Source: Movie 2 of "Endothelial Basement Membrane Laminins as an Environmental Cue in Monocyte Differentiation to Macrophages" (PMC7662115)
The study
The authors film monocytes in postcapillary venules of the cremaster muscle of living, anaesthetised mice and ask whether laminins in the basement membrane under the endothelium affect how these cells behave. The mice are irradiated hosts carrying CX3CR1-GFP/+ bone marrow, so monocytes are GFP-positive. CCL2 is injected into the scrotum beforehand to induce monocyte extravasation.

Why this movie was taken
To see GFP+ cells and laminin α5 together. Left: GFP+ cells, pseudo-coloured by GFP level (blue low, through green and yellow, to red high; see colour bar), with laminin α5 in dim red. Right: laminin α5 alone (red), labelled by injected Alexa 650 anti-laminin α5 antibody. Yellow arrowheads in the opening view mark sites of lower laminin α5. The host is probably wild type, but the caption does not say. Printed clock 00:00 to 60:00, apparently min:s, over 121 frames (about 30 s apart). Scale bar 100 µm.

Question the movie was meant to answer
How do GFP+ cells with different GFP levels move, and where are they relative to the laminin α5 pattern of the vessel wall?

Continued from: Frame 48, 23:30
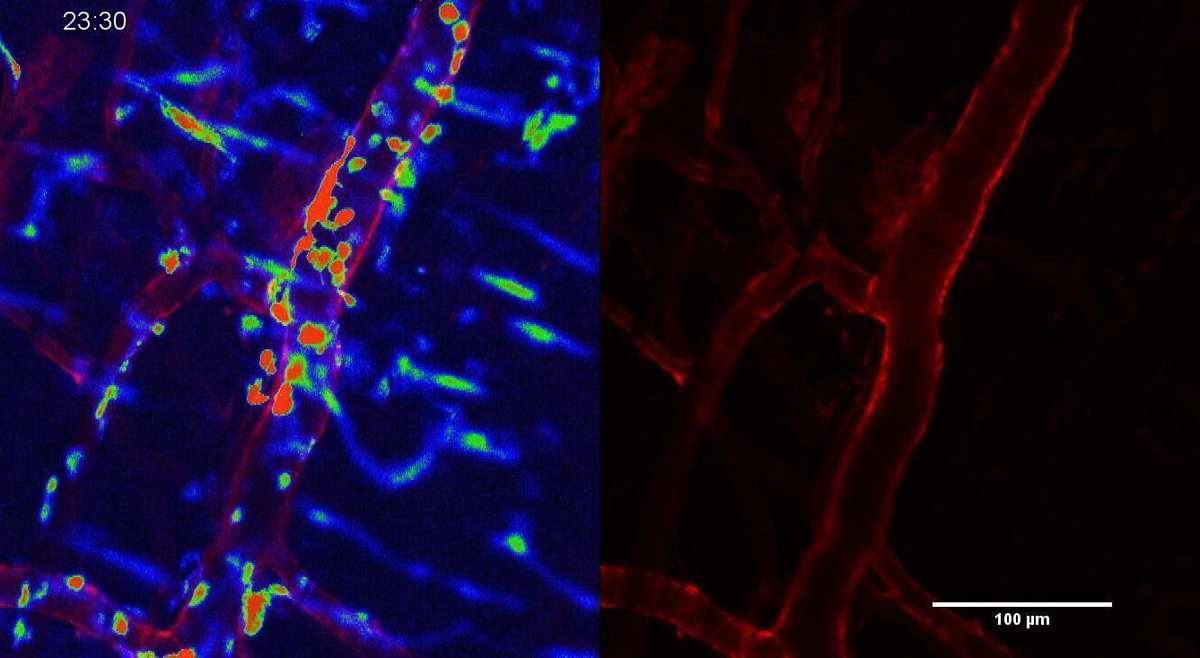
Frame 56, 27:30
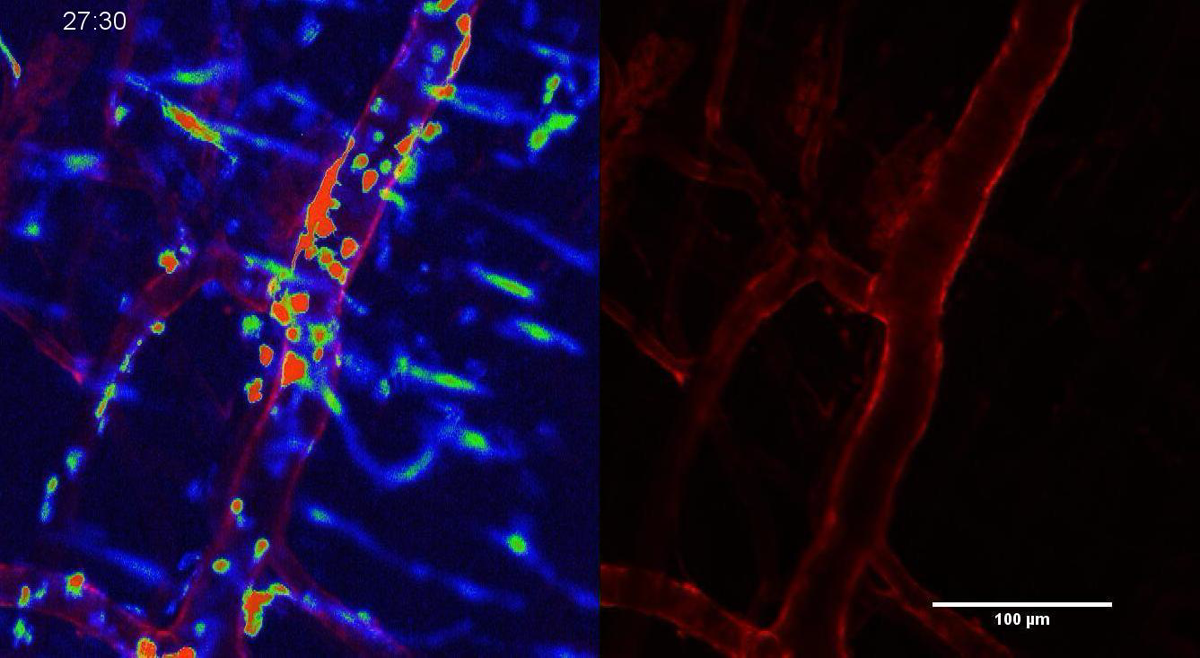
The GFP-high cell that pushed through the wall opposite the side branch fades outside it. Its outer body drops to lower GFP by 24:30 and is barely visible by 25:30, leaving a thin process that runs from the α5 line into the tissue at 27:30. Going deeper or flattening would explain this; loss of GFP within two minutes would not. Whether the whole cell left is unresolved.

Below the bend, the jam loosens as GFP-high cells crawl on, so contact delayed them without holding them for good. Three advance in file by about 15-20 µm each, and the rearmost speeds up after 25:00. The lead cell parts at about 25:00 from a lower-GFP cell that stays behind, so what looked like one bright body was probably two overlapping cells. The two GFP-high bodies just outside the α5 line hardly move, including the one that appeared to pass through the wall there, so that cell slowed once outside.

Beside the spread mass, a GFP-high cell sits still until 26:00, moves about 8 µm by 27:00, then about 15 µm in 30 s, as if its adhesions gave way and re-formed under flow. Neighbours join the mass and round apart again. The α5 pattern is unchanged.

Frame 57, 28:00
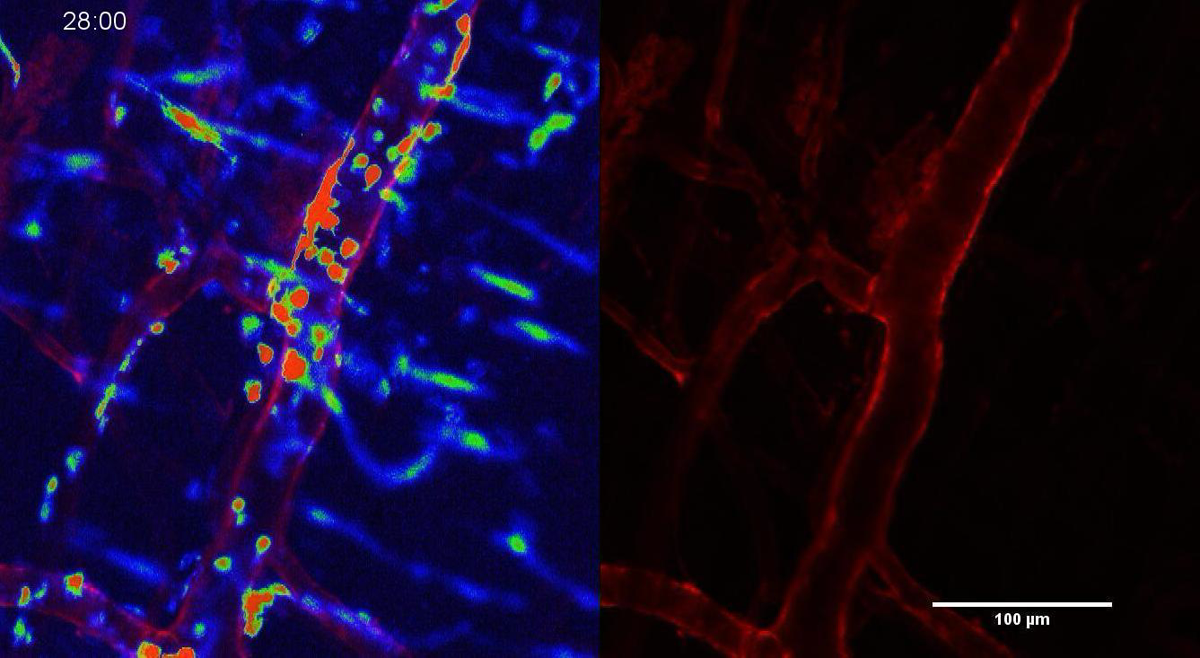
A lower-GFP cell now makes the fastest clear move in the venule, while most GFP-high cells near it stay anchored. Beyond the spread mass, it travels about 8 µm in 30 s toward the opposite wall and comes up beside a GFP-high cell there. If it is the same cell throughout, that is about 16 µm/min, so fast crawling or brief slipping and re-adhesion would both fit. Its apparent GFP level may still reflect depth, so this does not assign it to a monocyte class.

Nearby, a GFP-high cell advances about 3 µm and draws out a tapered rear, as a polarised crawler does when its trailing adhesions release last. Its immediate neighbour does not move. By the side branch, two GFP-high cells shift only 2-3 µm, and the large body below them rounds slightly, consistent with firm attachment and cortical reshaping. The laminin α5 pattern is unchanged, with no crossing resolved.

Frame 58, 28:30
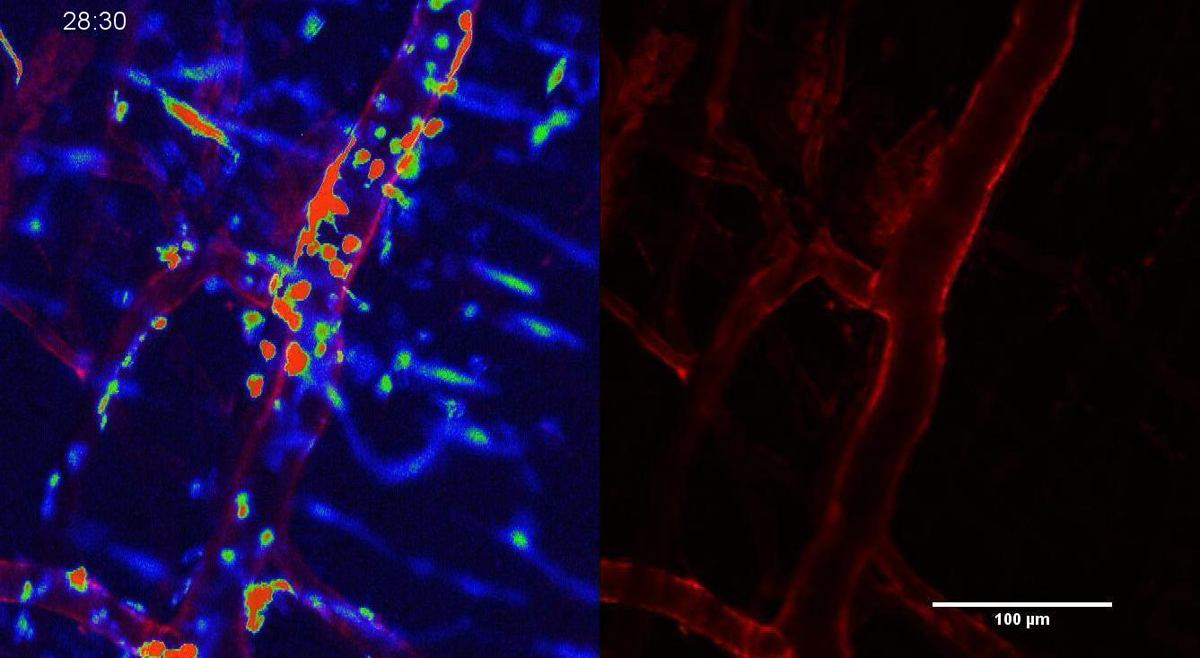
GFP+ cells mostly hold their attachment during this half-minute. Many cells inside and outside the venule, together with the laminin α5-labelled wall, shift by about 3 µm, so this is largely tissue displacement. Allowing for it, most cells shift by no more than about 1-2 µm, too little to call crawling. The fast lower-GFP cell from the last interval now stays beside its GFP-high neighbour, so it probably re-formed firm adhesions.

Shape changes without clear travel suggest that the actin cortex stays active in adherent cells. The large body below the side branch becomes more lobed, and the spread mass changes its small side processes. Just above, two GFP-high bodies now read as one, through closer contact or overlap.

Several extravascular and lower-venule cells dim while some perivascular bodies brighten, so a small focal change is likelier than altered GFP content. The laminin α5 pattern is preserved, and no crossing is resolved.

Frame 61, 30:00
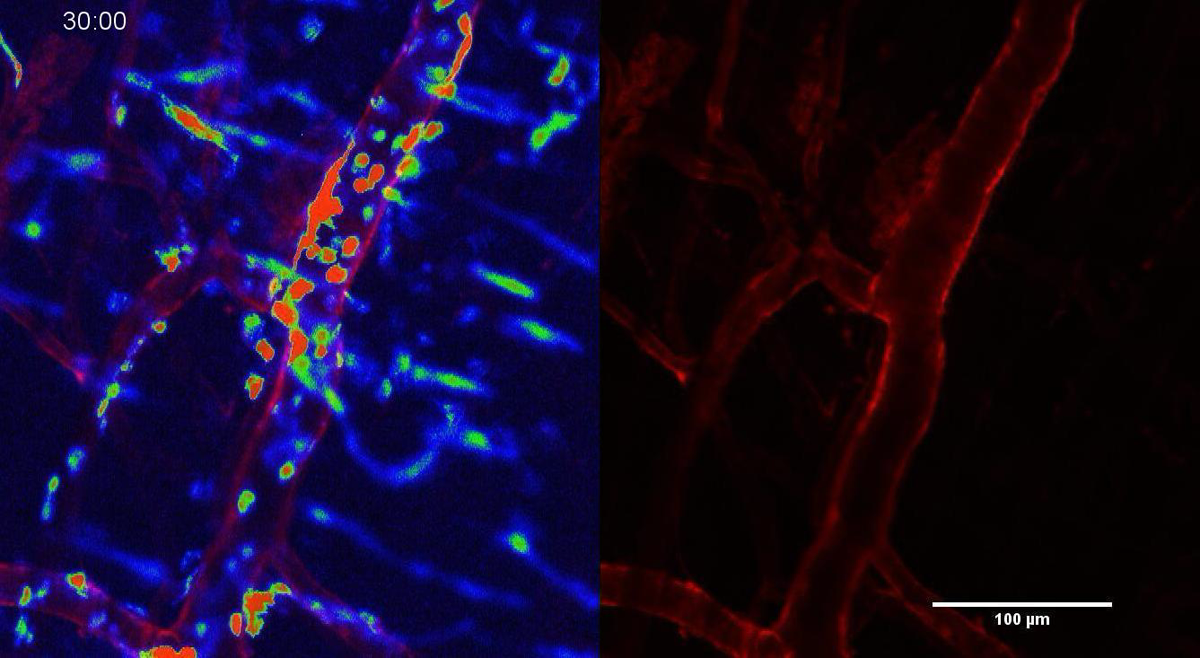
Blood exchange with the venule dominates, while most GFP+ cells stay anchored. By 29:00 three GFP-high bodies occupy formerly empty places, probably arrested from the bloodstream. One, near the side branch, is gone by 29:30, a capture that failed to become firm adhesion. Another, beside the spread mass, moves about 9 µm in 30 s, then slows against a GFP-high neighbour. The third stays next to the lower-junction mass.

In the lower venule a cell holds still until 29:30, then vanishes as another appears about 40 µm farther along the shared direction. This exceeds ordinary crawling, so slipping and recapture, or one loss plus one new arrest, fits better.

The large body below the side branch narrows and extends about 7 µm to touch the cell ahead. Behind it a lower-GFP band emerges: a trailing rear, or an underlying perivascular cell coming into focus. Laminin α5 is unchanged, so this is not evidence of crossing.

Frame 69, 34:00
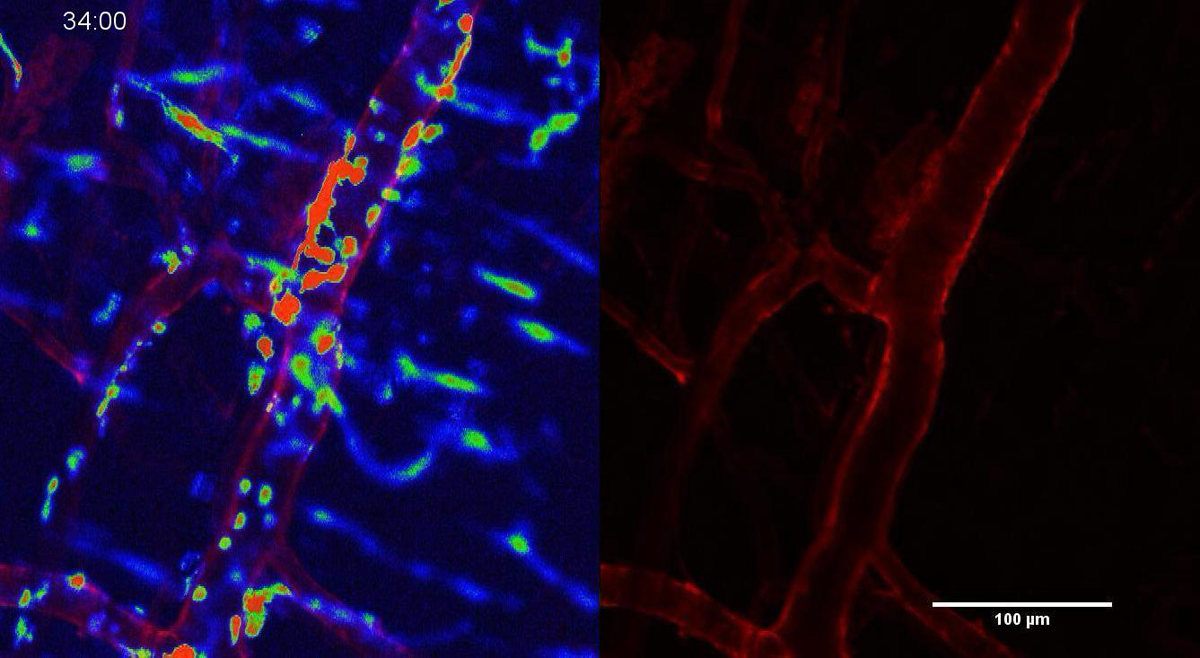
New GFP+ cells enter the lower venule while cells near the side branch crawl into closer contact. The lower-venule cell nearer the bend is lost by 30:30. Beside the one that remains, a second body appears at 32:00, and the two stand about 12 µm apart by 33:30. A new capture, or two overlapping cells separating, is likelier than division. Two more arrive near the lower junction by 33:30. If they are the leading pair at 34:00, both moved about 22 µm in 30 s, suggesting slipping under flow before firm arrest.

Below the side branch, the extended GFP-high cell leaves its place by 30:30, apparently joining the cell ahead. The lower-GFP band stays behind for the rest of the interval, so a separate, probably perivascular cell now fits better than a trailing rear. Neighbours touch, part by 32:30 and regroup, while the spread mass gains an arm, probably from adjoining cells.

At the earlier exit site below the bend, a small bright speck shows on the α5 line from 33:00 and enlarges by 34:00. It could be the tip of another cell inside the wall, or a perivascular process; no passage is seen yet, and the α5 pattern is unchanged.

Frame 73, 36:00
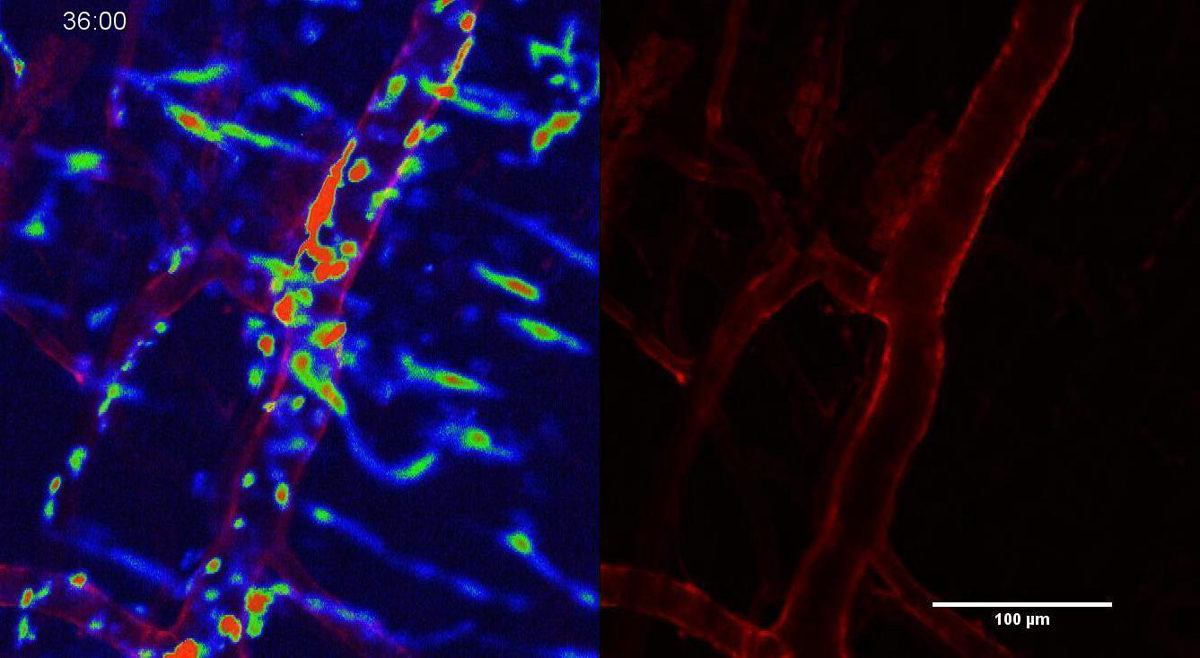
GFP-high cells are crawling and regrouping at different rates, and one is lost from the lower venule. The trailing crawler advances about 17 µm in two minutes (8 µm/min). A cell farther along covers about 10 µm by 35:00, then nearly stops, while the next vanishes between 34:30 and 35:00, probably by detachment. A fourth barely shifts, so firm adhesion and crawling coexist among neighbours.

Opposite the lower edge of the side branch, a GFP-high cell leaves its lower-GFP neighbour for the venule wall. It lengthens from about 12 to at least 16 µm and points its leading end at the α5 line, close to the weak stretch marked by the upper arrowhead. A cell probing for an exit would do this.

Beside the side branch, a paired GFP-high body crawls up to join the mass above, and a lower-GFP body emerges from its neighbour, probably an overlapping cell moving out. The spread mass's arm rounds off separately at 36:00, supporting an adjoining cell.

Extravascular cells brighten together in that last half-minute, so focus probably shifted, and a cell newly visible in the upper venule need not be an arrival. The α5 pattern is unchanged, and nothing has yet passed it here.

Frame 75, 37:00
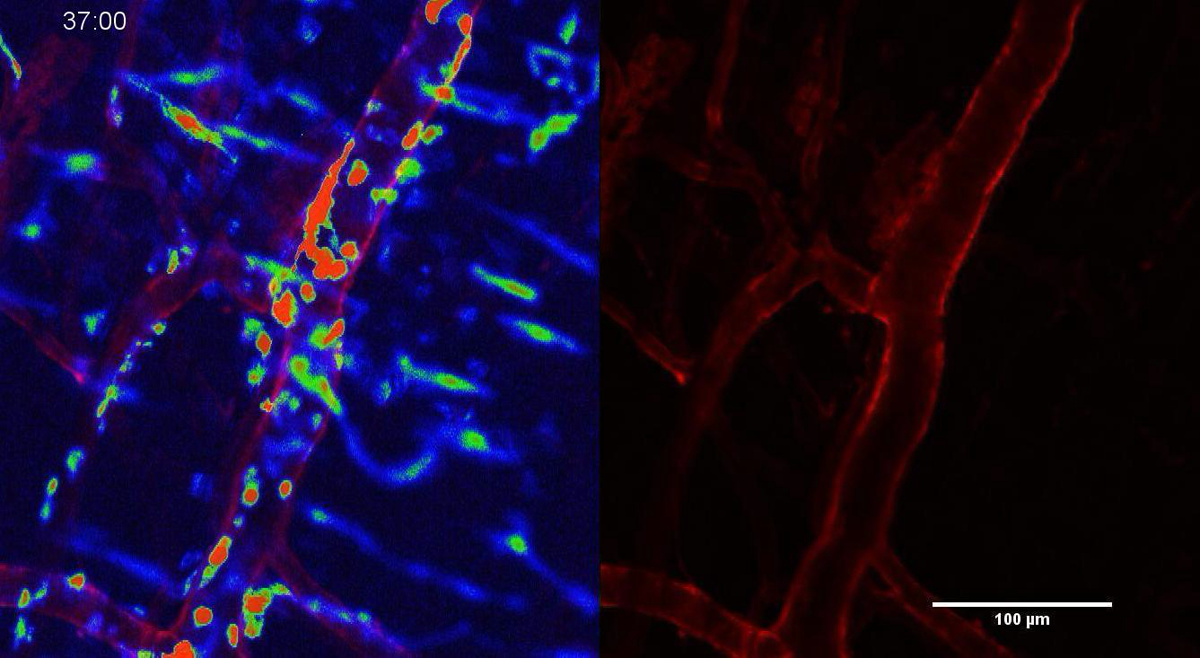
New GFP-high cells attach in the lower venule while their neighbours stay firmly adherent. At 36:30 a large GFP-high cell lies over the place of a small lower-GFP cell. By 37:00 it is about 16 µm farther along the shared direction, against another lower-GFP cell, and the small one is uncovered where it was. A recently captured cell slipping, or crawling fast, over a stationary one would explain this. Just behind, a GFP-high body advances about 8 µm by 36:30, then stops and looks larger, with a lower-GFP body trailing it, probably a second cell in contact. Another GFP-high cell lodges by the lower junction and stays through 37:00, suggesting firm arrest.

Extravascular cells dim while the body that emerged near the side branch now reads GFP-high without moving far. This fits returning focus, not GFP synthesis. The upper-venule cell doubted at 36:00 vanishes with the same change. Laminin α5 is unchanged, with no crossing resolved.

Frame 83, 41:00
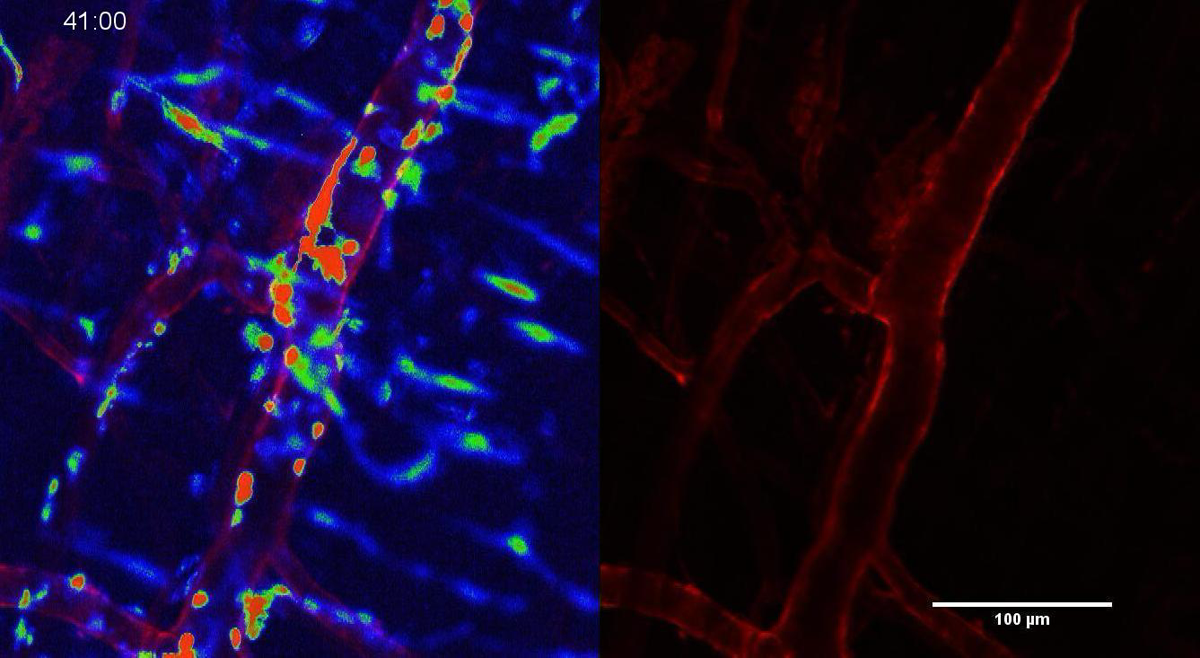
A GFP-high cell opposite the side branch is squeezing into the venule wall. Lying against the α5 line, it thins from a broad spindle to a thread about 2 µm wide by 41:00, while its leading tip moves up to and slightly beyond the line. Its visible area falls more than fivefold without the sudden loss expected of detachment. The place is the weak stretch marked by the upper arrowhead, where α5 reads about half as bright as the wall on either side. This fits a monocyte entering a narrow passage, though flattening or changing depth could add to the fading.

Elsewhere, GFP-high cells crowd together in the lower venule after one rapid move. By 37:30 the enlarged body there has left its place: one GFP-high body lies about 25 µm ahead, behind a stationary leader, and a smaller one about 10 µm ahead. If both came from it, two cells parted, the faster slipping under flow. The faster touches the leader by 38:30 and they scarcely move. On the opposite wall, another crawls about 15 µm in four minutes.

Just above, a GFP-high cell emerges beside an anchored lower-GFP body and crawls along it at about 6 µm/min, so the two are separate. The α5 pattern is unchanged.

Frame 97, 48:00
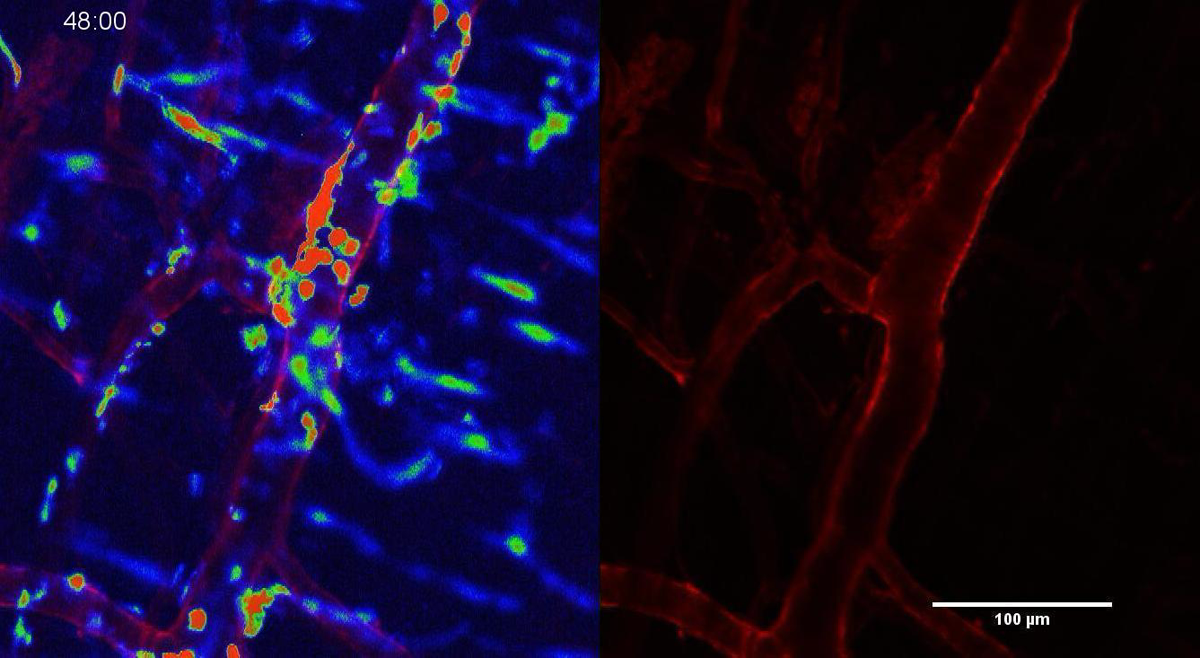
A GFP-high cell emerges outside the venule opposite the side branch, the clearest apparent exit in the movie. By 42:00 the thread that had entered the wall ends in a small GFP-high bead at the outer edge of the α5 line; the thread behind it then disappears. The bead swells from 43:30, is a rounded body outside by 45:00, and by 48:00 is about 13 µm long and about 5 µm from the line. Contents passing from rear to front through a constriction, then re-expanding, is how transmigration looks. It happens at the α5-weak stretch by the upper arrowhead. A perivascular cell sliding around the vessel would fit the hourglass less well, but cannot be excluded in projection.

Below the bend, the touching GFP-high pair holds until 43:30 and is gone by 44:30, probably detached, so prolonged contact did not secure adhesion. On the opposite wall, a crawler closes about 12 µm on its stationary neighbour and touches it by 47:00.

The lower spread mass separates into rounded bodies, supporting a cell cluster, while its long upper part persists. Farther up, a lower-GFP cell elongates and crosses toward the opposite wall, so migration can run across the vessel too.

